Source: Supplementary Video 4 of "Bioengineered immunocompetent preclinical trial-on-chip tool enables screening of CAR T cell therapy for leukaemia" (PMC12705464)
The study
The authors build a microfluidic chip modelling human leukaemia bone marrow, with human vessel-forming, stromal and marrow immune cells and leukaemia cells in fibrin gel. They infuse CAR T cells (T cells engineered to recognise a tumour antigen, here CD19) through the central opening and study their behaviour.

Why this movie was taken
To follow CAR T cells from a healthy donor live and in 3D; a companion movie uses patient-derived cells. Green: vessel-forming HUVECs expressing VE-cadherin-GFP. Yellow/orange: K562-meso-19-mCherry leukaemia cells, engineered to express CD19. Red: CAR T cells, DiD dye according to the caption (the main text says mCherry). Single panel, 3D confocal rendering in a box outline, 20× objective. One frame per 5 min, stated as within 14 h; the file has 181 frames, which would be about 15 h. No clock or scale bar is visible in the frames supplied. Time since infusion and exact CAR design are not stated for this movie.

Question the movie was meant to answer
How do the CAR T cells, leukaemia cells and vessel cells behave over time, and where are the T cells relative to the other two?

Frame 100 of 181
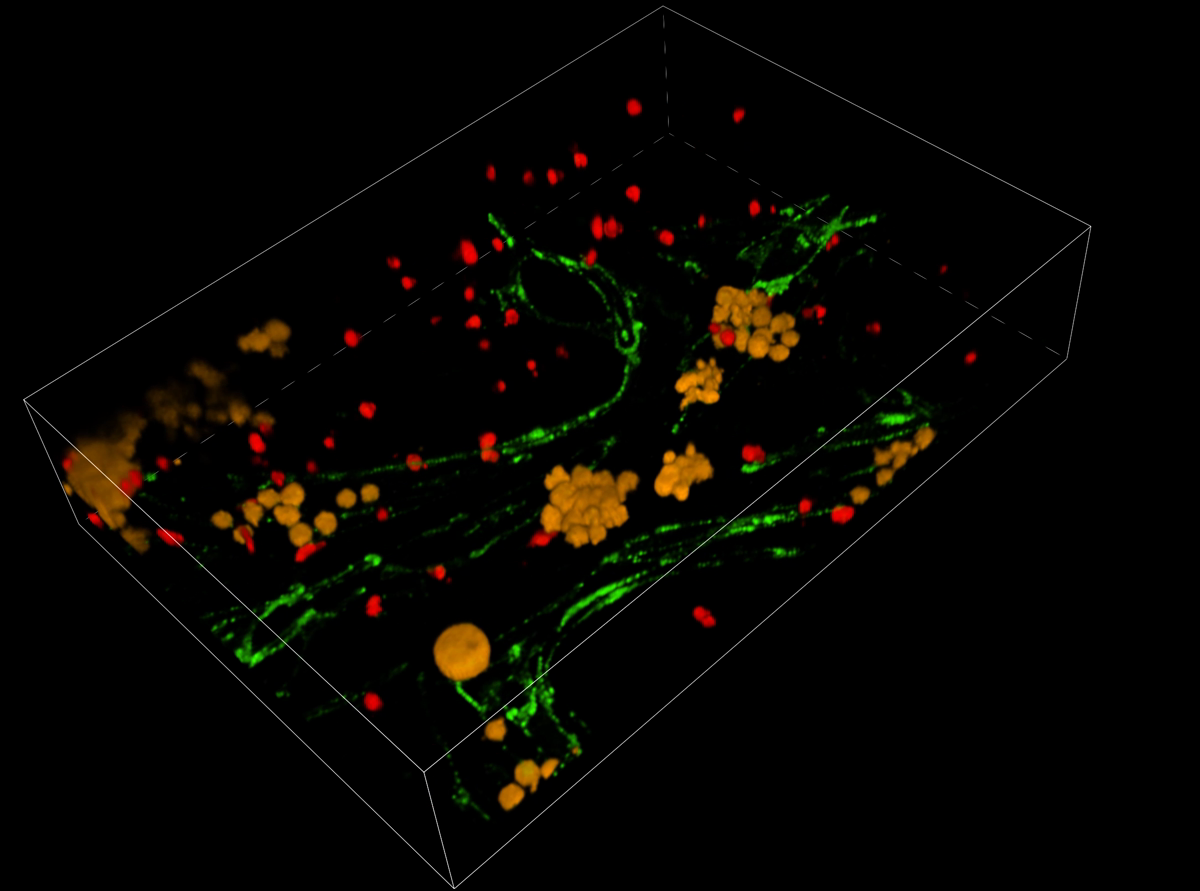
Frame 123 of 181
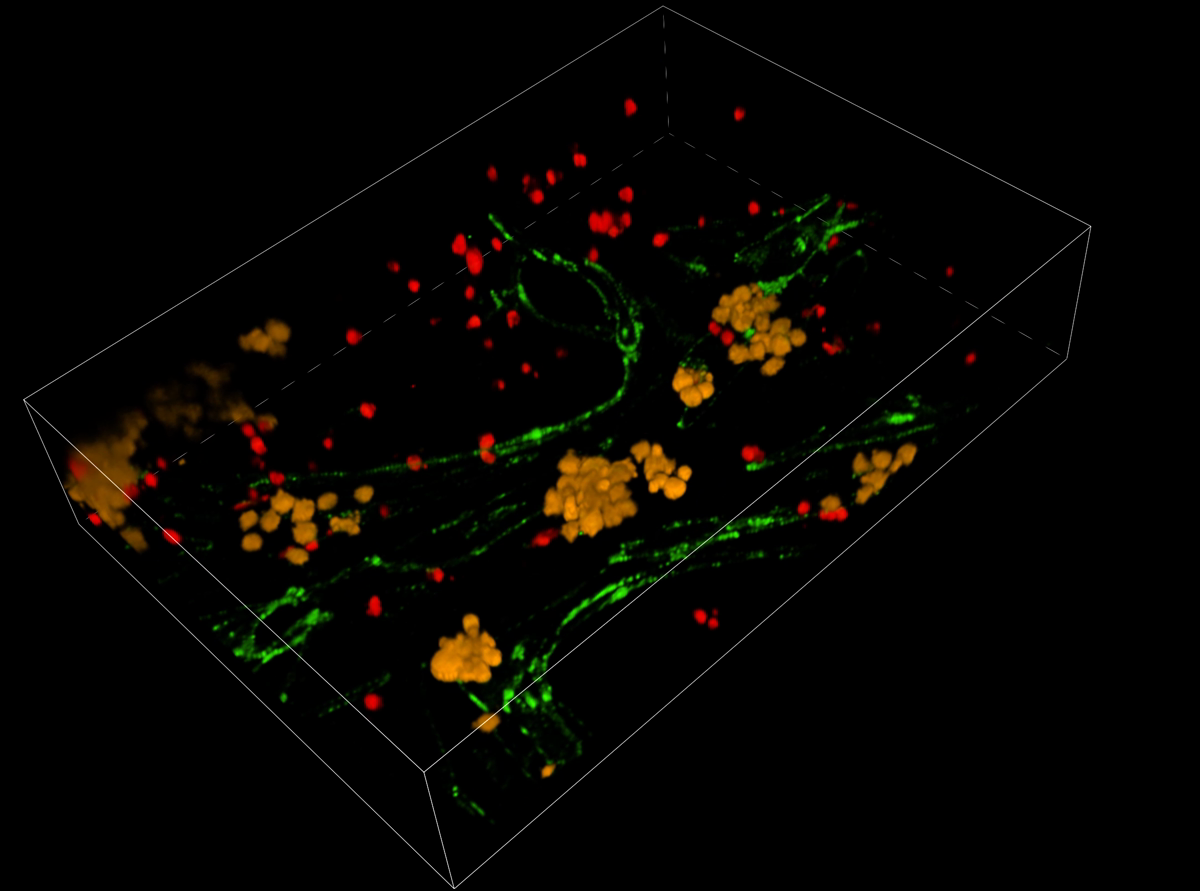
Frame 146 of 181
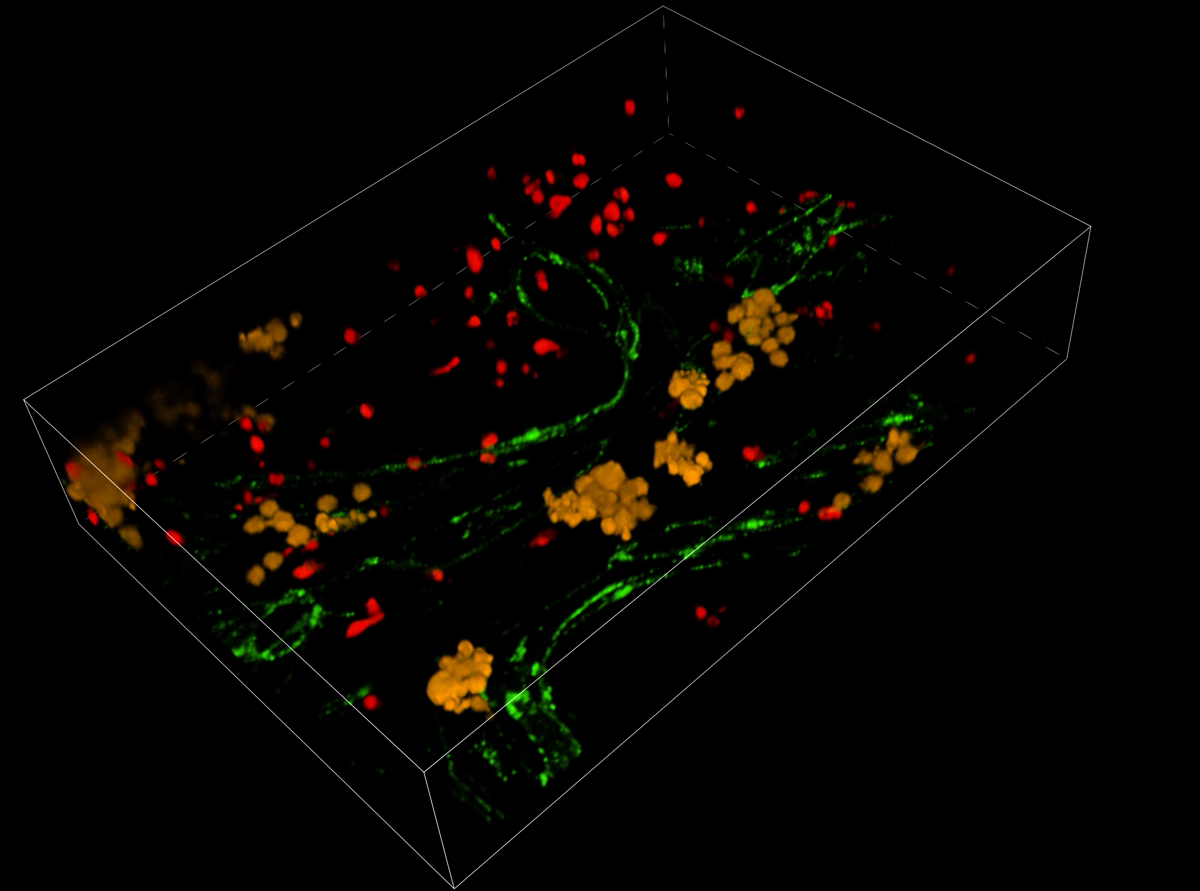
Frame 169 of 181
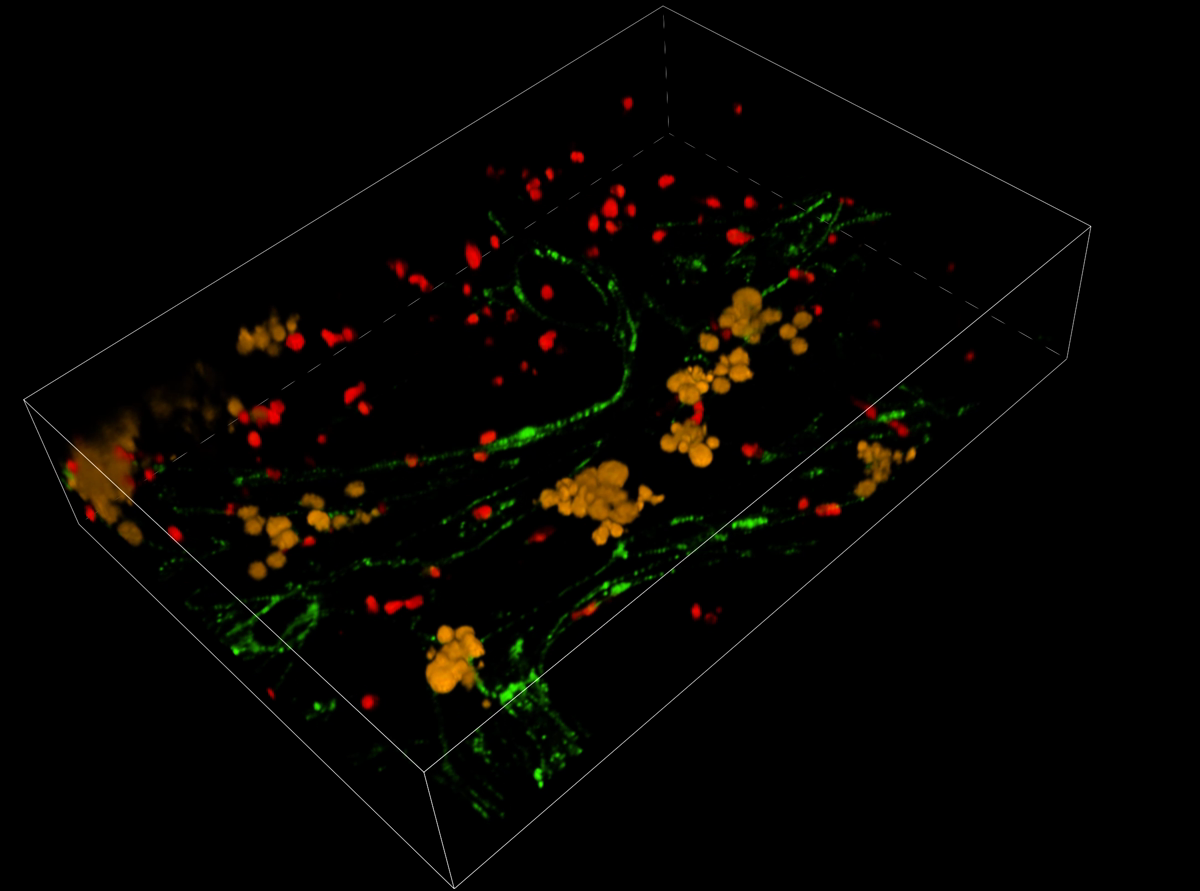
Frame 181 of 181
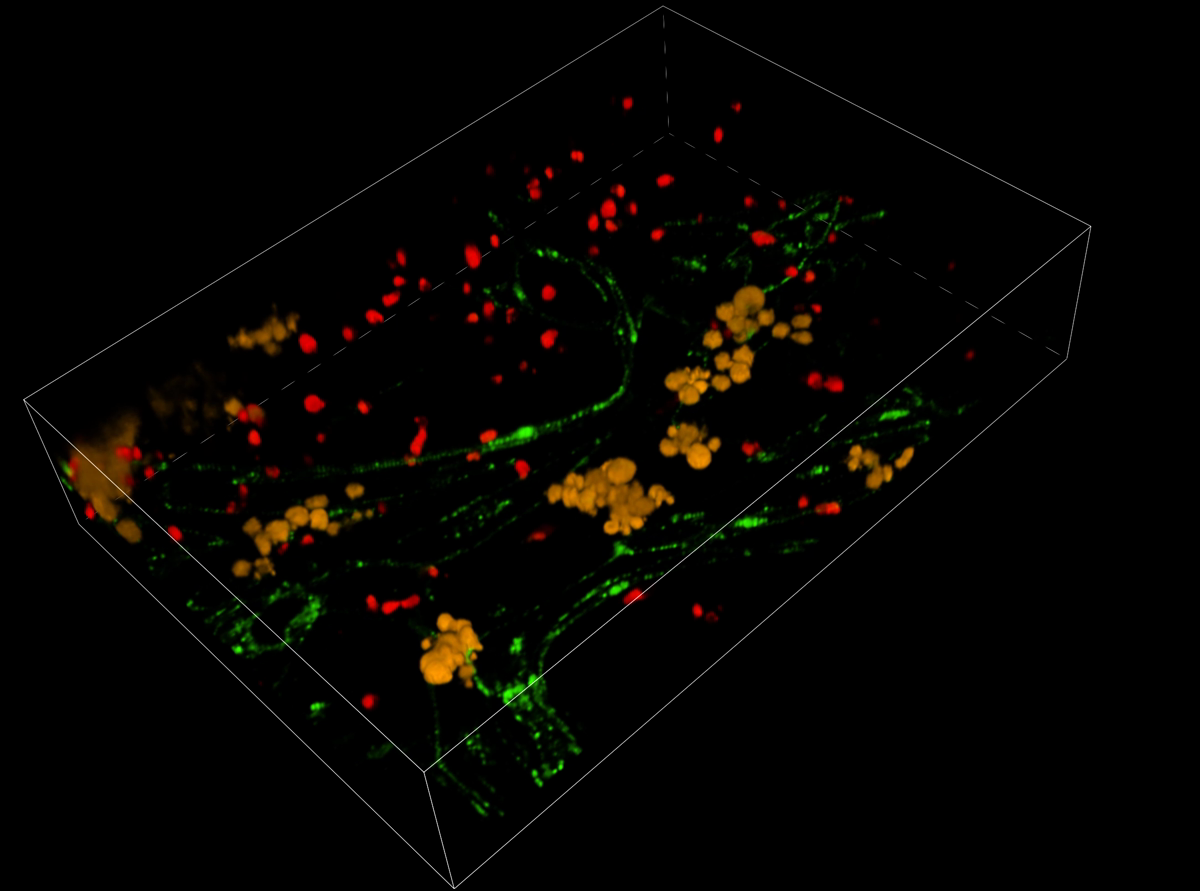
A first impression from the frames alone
K562 cells with apoptotic-looking lobes keep their shape and mCherry for hours: neither lysed, cleared nor rounded up. Seen: cells turn lumpy from about frames 83-100 (giant cell 107-108), yet the lobed groups still hold mCherry at frame 181, roughly 6-8 h later. The small cluster below the upper one goes from ragged (frame 100) to fewer, rounder lobes (frames 109-134). The solitary K562 cell instead vanished in one step near frame 73. Known: apoptotic bodies are usually engulfed, or become leaky through secondary necrosis, within hours, and this chip is said to contain marrow immune cells. Inference: either these cells are alive and in lasting non-apoptotic blebbing (sublethal perforin injury with membrane repair, high cortical contractility, light stress), or clearance of corpses fails in this niche. Sublethally hit survivors would change how killing is scored by shape.

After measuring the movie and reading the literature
Lobed leukaemia cells stay visible for hours
In a bone-marrow chip treated with CAR T cells, three of three followed leukaemia cell groups that broke into lobes kept their fluorescence for six to seven hours without ongoing blebbing, which fits ordinary uncleared apoptotic remains, although whether they were dead was not tested.

What cannot be tested comes first. There is no death marker, no macrophage label and no T-cell-free movie, so death, cause and clearance remain inference. A control added at the end also weakened my earlier argument that stillness shows death.

The observation holds in 3 of 3 named structures. The giant K562 cell is a smooth sphere at frame 106 and fully lobed at 108 (solidity 0.98 to 0.85). The small cluster and side group become ragged between about frames 80 and 107. All three are still fluorescent at frame 181, about 6-7 h later. A solitary cell instead disappears between frames 72 and 73, so sudden loss is visible when it occurs.

The first reader proposed lasting blebbing. That predicts continuing surface change or recovery to round cells. In the small cluster, frame-to-frame texture correlation rises from 0.62-0.66 to 0.89-0.94 after lobing, and in the side group from 0.49-0.73 to 0.91-0.93. In frames 148-180 the lobed groups score 0.91 and 0.93, two unlobed neighbour windows 0.64 and 0.73, and isolated round objects 0.70. None of the three groups returns to whole round cells. Active blebbing at the 5-min scale is therefore disfavoured.

But earlier unlobed cells can be equally still: 0.95 for the solitary cell, 0.91 for isolated round cells and for the central cluster. The late round objects are smaller and neighbours dimmer, which may lower their scores. Smooth round lobes remain in the side group. A quiet, damaged survivor is thus not excluded.

In the companion movie one giant cell lobes at about frames 119-124 and remains lumpy for about 6 h. Persistence repeats there; freezing is not clear. The trigger is open: no T cell is in projected contact with the main-movie giant cell at sampled frames 93-117, whereas a T cell sits on the companion's giant cell. Light stress or cytokine could contribute.

Ordinary apoptosis with uncleared remains is the simplest reading, about 70%. Apoptotic bodies are reported to last 3-6 h in culture (PMC12401683), and leukaemia targets of T cells can be apoptotic before they lyse or die by sudden necrosis (PMC9043813). The source paper's figures viewed show the sudden-loss death (Fig. 2b, Extended Data Fig. 3c) and daily cell counts over two weeks (Supplementary Fig. S9), not lobing or its duration. What remains is modest: remains or damaged cells can stay fluorescent for at least six hours in this chip.

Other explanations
1) Living cells in lasting active blebbing: about 5%. Predicts lobe turnover or re-rounding; neither seen in 3 of 3, though blebs cycling and returning between 5-min frames could be missed.
2) Living but quiescent damaged cells (sublethal injury, stopped blebbing): about 12%. Not excluded, because unlobed cells can be equally still and some lobes are smooth and round. Needs a viability dye or regrowth.
3) Abnormal failure of macrophage clearance: about 5%. Remains are seen uncleared, but macrophages are unlabelled and local density unknown; untested.
4) Light or culture stress as the trigger, compatible with the best explanation: about 40% as a contributor. For: lobing at the three main-movie sites starts between frames 80 and 108 and in Video 5 at about 119-124, 7-10 h into imaging; displayed green falls. Against: many cells under the same light stay unlobed. No control movie.
5) Rendering artefact: under 3%; smooth cells are present in the same frames and the giant-cell event recurs in Video 5.
6) Giant sphere is a spheroid loosening, or a polyploid cell budding (that object only): about 8%; no nuclear label.

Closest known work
Nearest opened: PMC12401683: apoptotic bodies are stable about 3-6 h in culture, then lyse, under NINJ1 control. Same: membrane-bound remains lasting hours. Differs: drug-treated macrophages, isolated bodies, no T cells or gel. Left as new: only that K562 remains in this 3D chip stay visible about 6-7 h (3 of 3 structures, plus 1 in Video 5).
PMC9043813 (opened): NALM6 targets of CTL show apoptosis, secondary necrosis or primary necrosis within 8 h; same mix of slow and sudden death, with a caspase reporter.
PMC6288192 (opened): Jurkat and THP-1 apoptotic blebbing over 4 h.
PMC4820656 (opened): NK killing of K562; passages found give no corpse durations.
Abstracts only: PMC8410835 (reversible sublethal CTL hits in solid-tumour targets; B lymphoma hits described as binary), PMC10368531 (CAR T IFN-gamma killing at a distance), PMC5655817 (anastasis), PMC9046281 (polyploid giant K562 in SF3B1 mutants).

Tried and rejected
The claim that stillness marks death was weakened by the added control: a solitary unlobed cell scored 0.95 before it vanished. The left-group, right-group and lower-cluster control windows were misplaced or returned no data; no result is drawn from them. Late central cluster: no data. Nearest-red for the small cluster was contaminated by T cells on the upper cluster. The Video 5 cluster mixes lobed and unlobed cells and shows no freezing. Giant-cell windows before about frame 65 picked the neighbouring cluster in a check and were not used.

